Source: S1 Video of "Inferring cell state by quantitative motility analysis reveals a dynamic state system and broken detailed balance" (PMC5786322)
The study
The authors wrote software (Heteromotility) that calculates 79 motility features, such as speed, distance, directionality and displacement distribution, from tracked cell paths. They apply it to simulated paths and to cultured mouse fibroblasts, myoblasts and muscle stem cells, to group cells into motility states and follow changes of state.

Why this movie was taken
It shows example wild-type mouse embryonic fibroblasts (MEFs, from E13.5 embryos), the untransformed counterpart of Myc/Ras-transformed MEFs. Cells were sparsely plated 16-20 h before imaging. Label-free DIC, 20X objective, 37°C, single panel. Numbers beside cells give the motility state (cluster) assigned by the analysis; colour-coded circles mark positions visited by each cell's tracked centroid. Not every cell is tracked. The corner label runs from T18 to T93, apparently a frame number; the paper gives 6.5 min per frame, so about 8 h in all. No scale bar.

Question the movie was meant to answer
How do individual wild-type fibroblasts move over several hours, and does movement differ visibly between cells given different state numbers?

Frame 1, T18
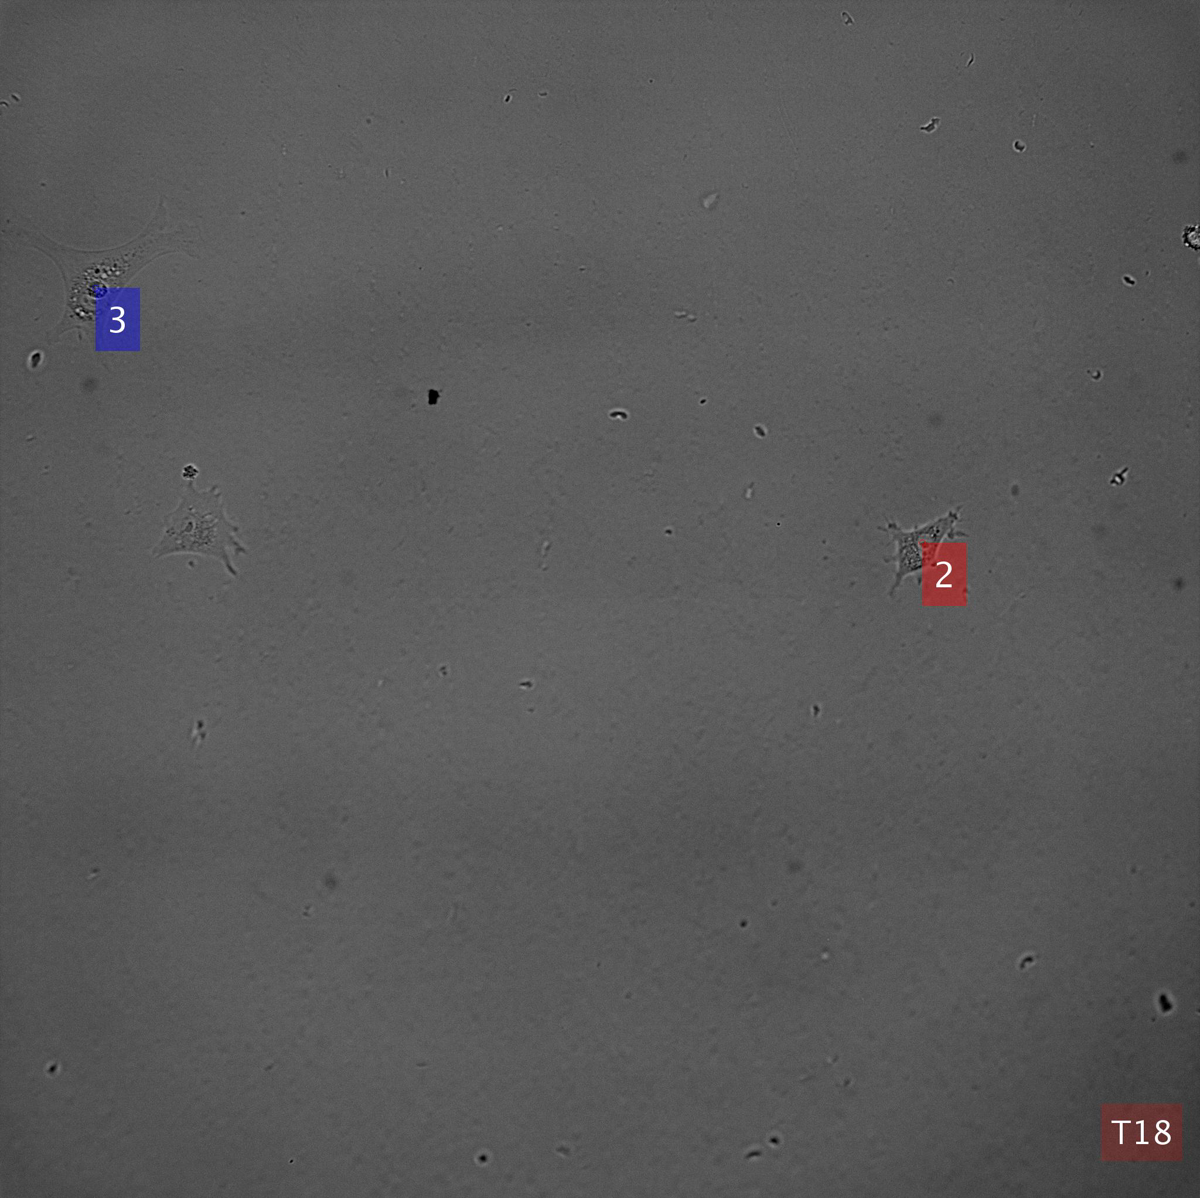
Three embryonic fibroblasts lie attached and spread on the dish, far enough apart that each should move without contact from its neighbours; a fourth, rounded and blebbing, lies partly in view at the edge of the field. Fibroblasts in general crawl by polymerising actin to push out a thin lamellipodium, anchoring it through integrin adhesions, and using myosin II to pull the body forward and release the rear. With no wound or imposed gradient described, direction should depend mostly on each cell's own polarity and how long one front outcompetes the others.

The three spread cells look under tension: their margins curve inward between pointed corners, as expected where contractile cortex is slung between adhesions. The state 3 cell is the largest, with long, thin extensions and organelles and vesicles crowded around its nucleus. The state 2 cell is smaller and bristles with short processes on several sides, and the untracked cell is polygonal, with spiky projections along one flank. None has a single clear front, so shape alone does not predict where they will go; the spikes could be new protrusions or retraction remnants.

The state numbers come from motility features, not from this snapshot. The coming hours will show whether the two labelled cells differ in speed or persistence, though one cell per state can only illustrate a difference.

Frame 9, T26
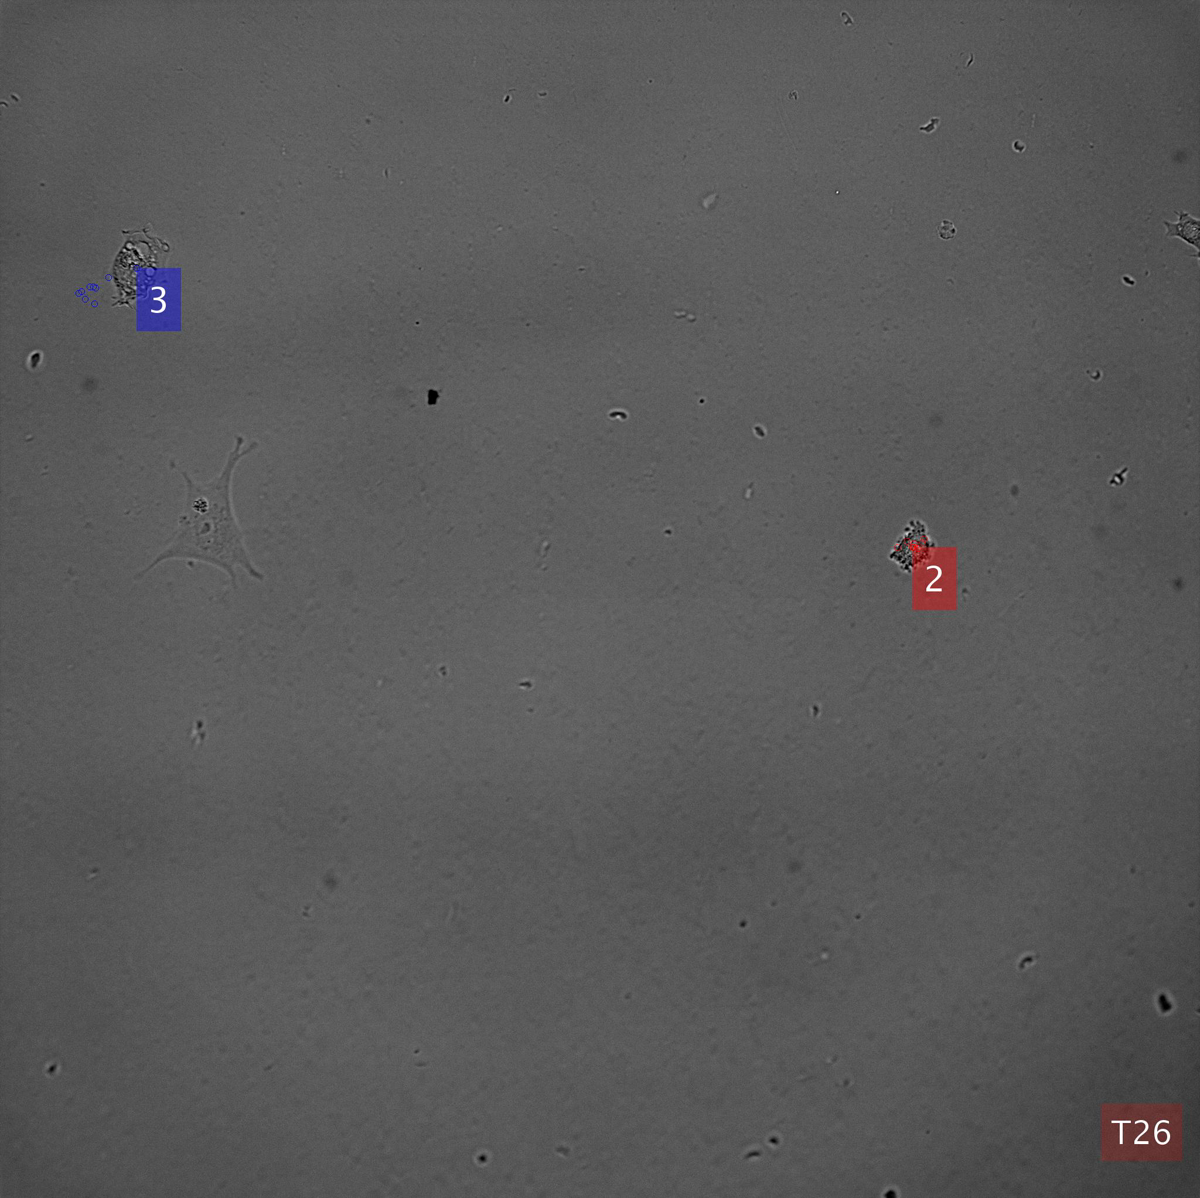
Competing fronts now decide where the state 3 fibroblast goes. Over about 50 minutes it first withdrew one arm and its body drifted toward the opposite one. That arm then came loose, and the cell gathered into a compact body, put out a ruffled margin on the other side and reversed, with most net displacement late. Probably myosin-driven contraction overcame the last adhesions, freeing actin and membrane for a new front.

The state 2 cell also drew in its processes, but its tracked positions pile up in one small patch: it remodels without travelling. Its knobbly margin could be ruffles or blebs; early rounding for division, or stress, remains possible.

The untracked cell did the opposite, extending slender, anchored arms while its body hardly moved. A particle at its edge travelled inward toward the nucleus as the arms advanced outward, most likely carried on the cell surface by rearward actin flow.

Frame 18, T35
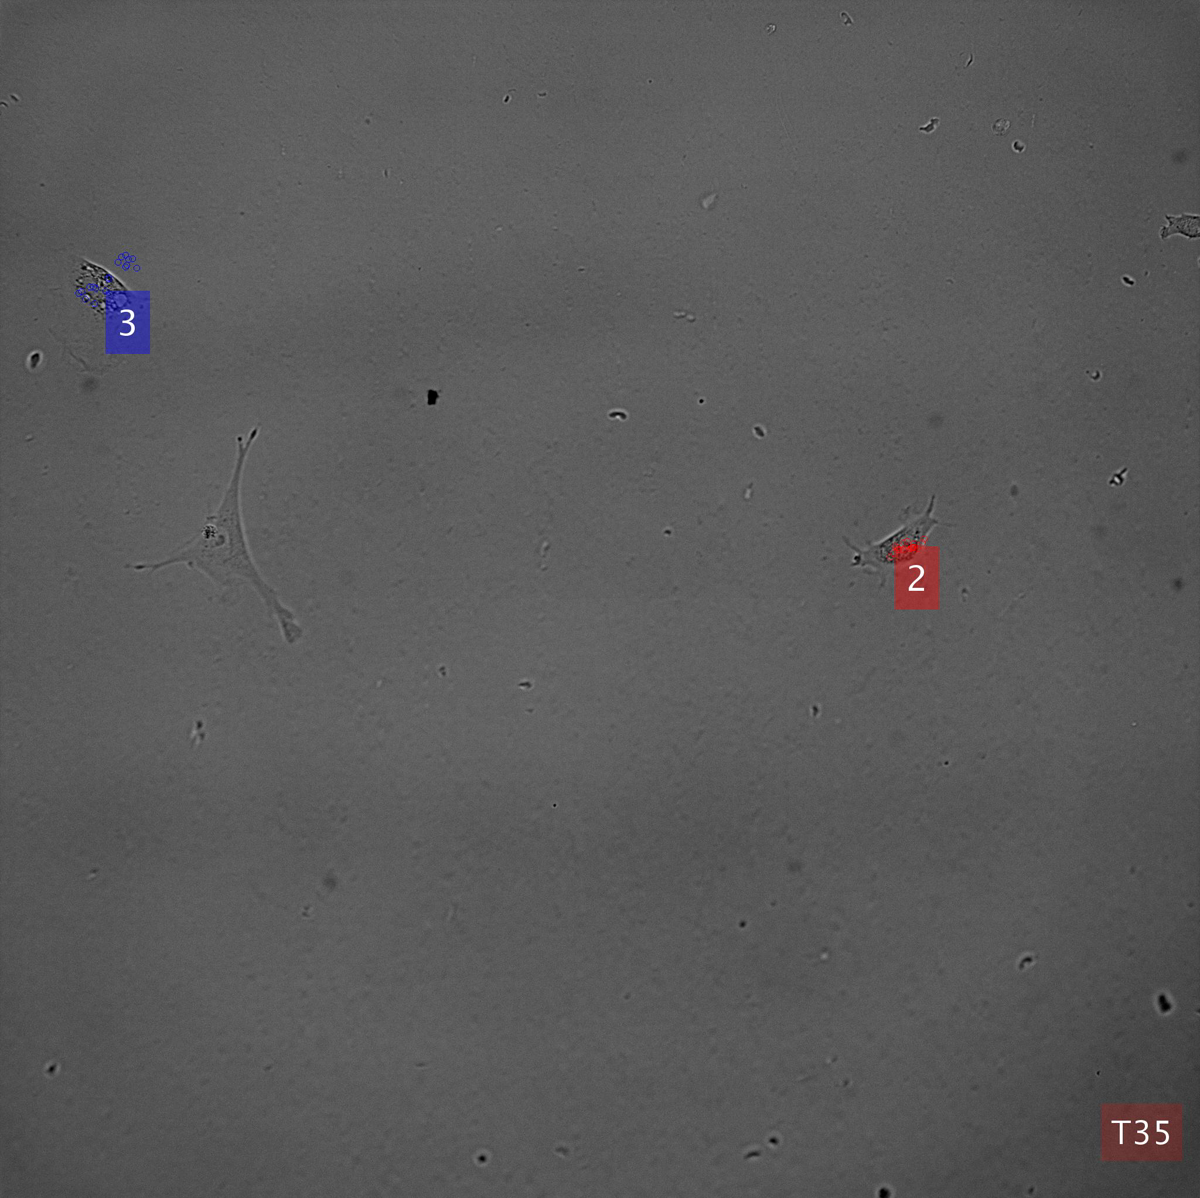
The state 3 fibroblast has reversed again, so its new front lasted under an hour. It first stretched between two opposing ends, with the ruffled end still advancing. The opposite end then fanned into a broad sheet, the former front narrowed to a tail, and the tail pulled in. The cell now has a smooth, taut rear and a thin lamella on the far side, the clearest polarity so far. Probably Rac-driven actin assembly won at one end while RhoA and myosin contracted the other. Its centroid has returned toward earlier positions: much movement, little net travel.

The state 2 cell respread as one cell into a spindle with processes at both ends, making division rounding or lasting stress less likely. Its body shifted only slightly.

The untracked cell lengthened one arm, which ends in a broad, paddle-like tip, while its other arms thinned to dense tips and one side spike withdrew. Its body followed that arm slightly, suggesting a dominant front is emerging.

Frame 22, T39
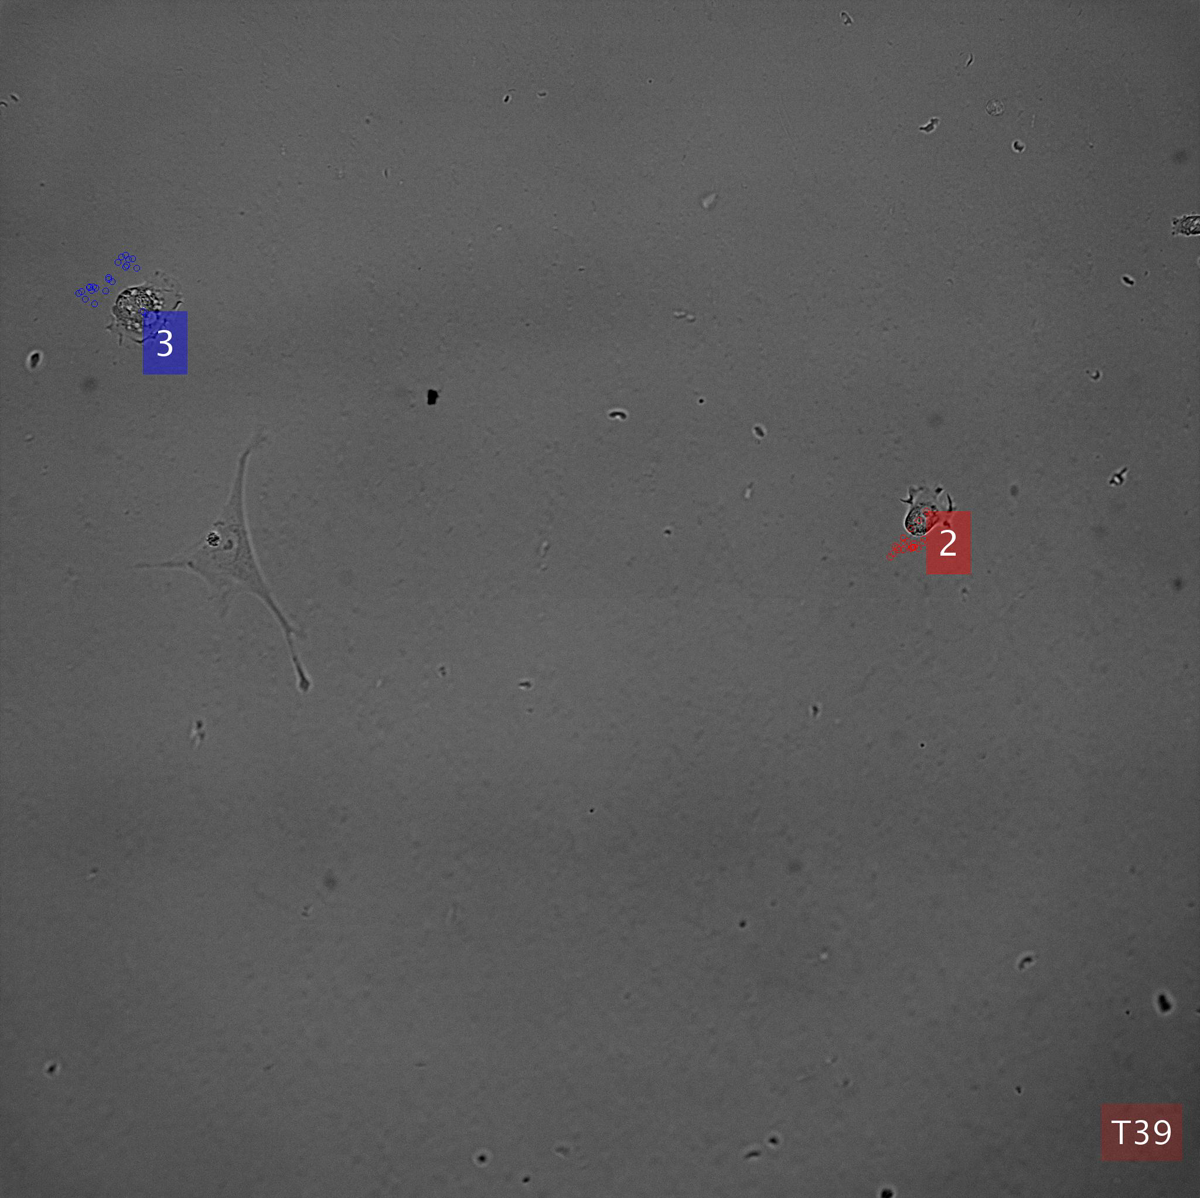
Both tracked fibroblasts settled on one front and pulled their bodies toward it. The state 3 cell lost its single front within minutes: the broad lamella gave way to two ruffling ends that stretched the cell between them. The end that had been the weaker side thinned to a tail and let go, and the cell gathered into a compact body, with its largest displacement last. It is now fringed by ruffles and fine threads, probably retraction fibres, so this is a third reversal, again probably driven by contraction.

The state 2 cell withdrew its rear process, branched its front, and shifted steadily toward it before rounding up behind a ruffled fan. It left its old patch, so my description of it as remodelling without travelling held only for the earlier interval.

The untracked cell forked the tip of its long arm, kept one branch and extended it, while the other shrank to a spur. Its body hardly moved, so protrusion is still outpacing traction, perhaps because its other arms remain attached.

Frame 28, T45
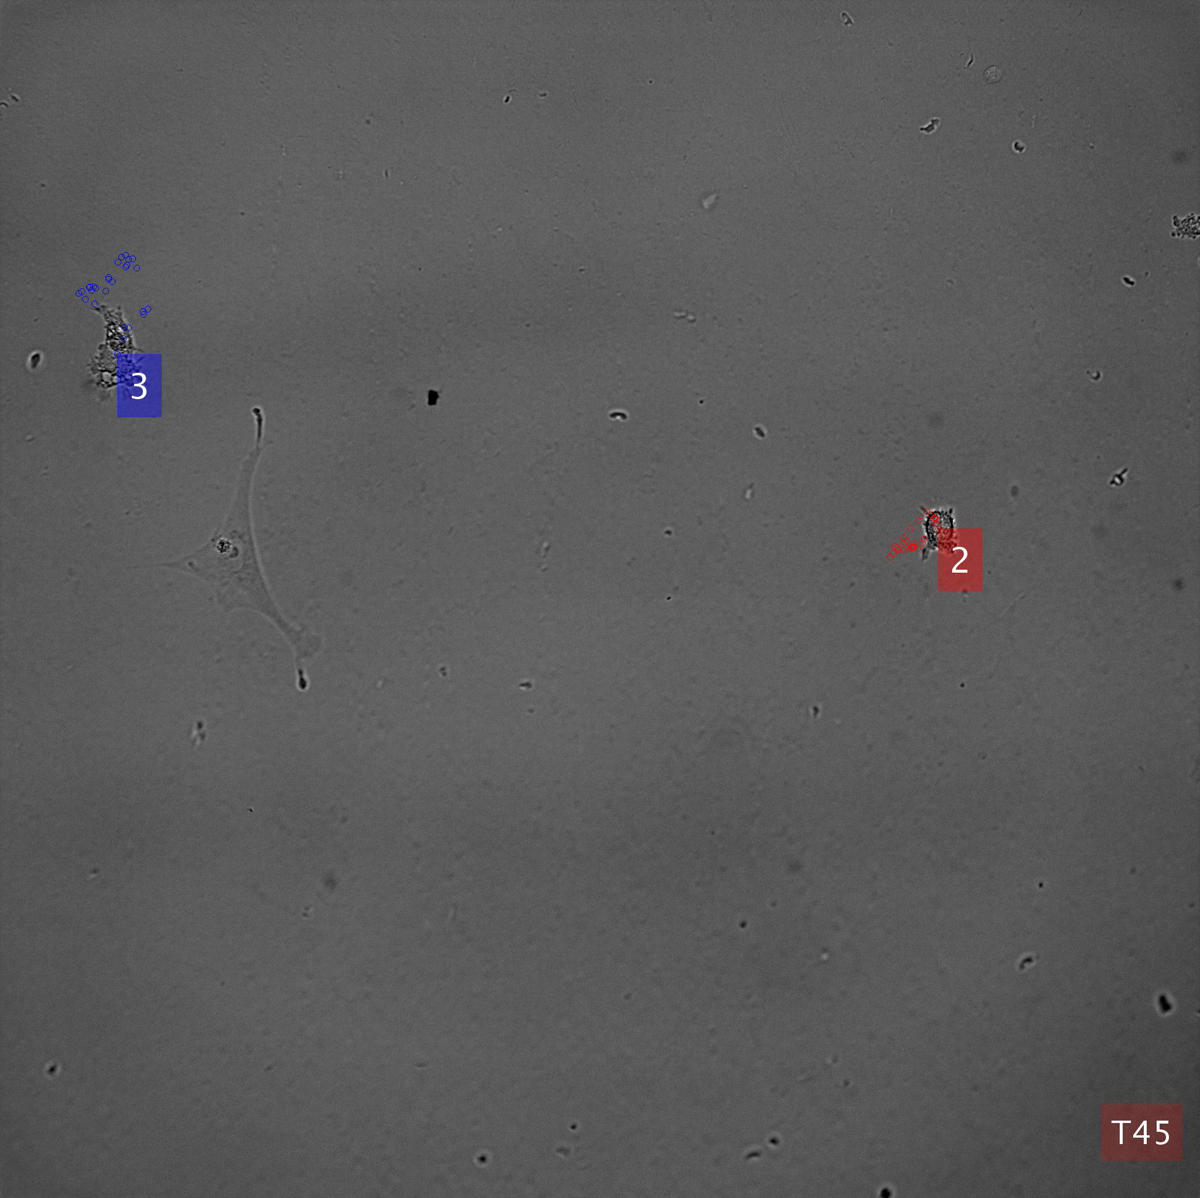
The state 3 fibroblast broke symmetry again and set off in a new direction. From its compact form it spread thin sheets with ruffled rims on opposite sides, as if two fronts were competing. Within minutes both were drawn in and the body shifted toward one side, then elongated with a narrowing rear and a broad, ruffling front. The rounded vesicles seen partway through may be macropinosomes formed as ruffles folded back, though DIC alone cannot show that.

The state 2 cell lost its ruffled fan and contracted into a small, spiky body. Its centroid crept only slightly farther, so its brief run has slowed without a stable front replacing the fan.

The untracked cell revived the spur on its long arm as a small lamella while the thin shaft beyond lengthened, then shortened back. Its opposite arm also advanced, forking before narrowing to a dense tip. With both ends active and the body almost still, my earlier suggestion of an emerging dominant front now looks wrong; opposing traction probably holds it in place.

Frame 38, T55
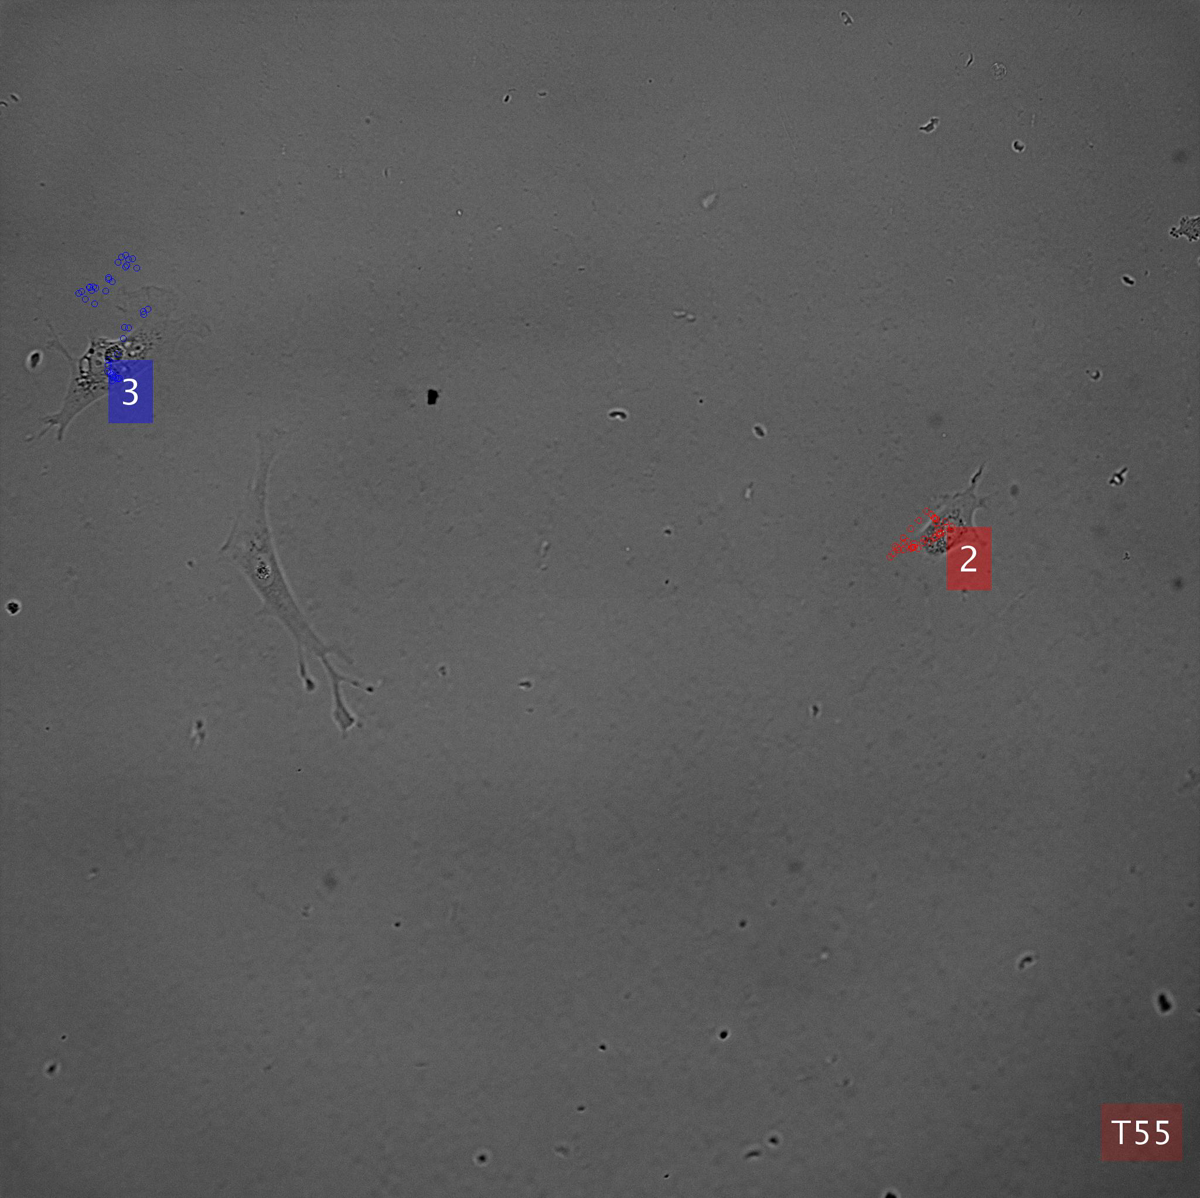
The untracked fibroblast has finally turned protrusion into movement. The lamella that began as a spur on its long arm grew steadily into a new arm with a fan-shaped tip, then narrowed to dense, forked ends, while the older shaft beside it stalled. Its opposite arm drew back and lost its dense tip, its side spike shortened, and the nucleus shifted toward the new arm. My earlier view that opposing traction held it in place no longer fits: probably fresh adhesions in the branch now out-pull weakening ones behind.

The state 3 cell's new run stopped early. After its tail pulled in, it spread thin, ruffled sheets at opposite ends and was stretched between a forked arm and a broad lamella, its body nearly stationary. Rounded vesicles remain around the nucleus.

The state 2 cell respread from its spiky form, extending a front away from its old path, then partly narrowing it to a long process. Its centroid only crept, so over this hour the two states barely differ in displacement.

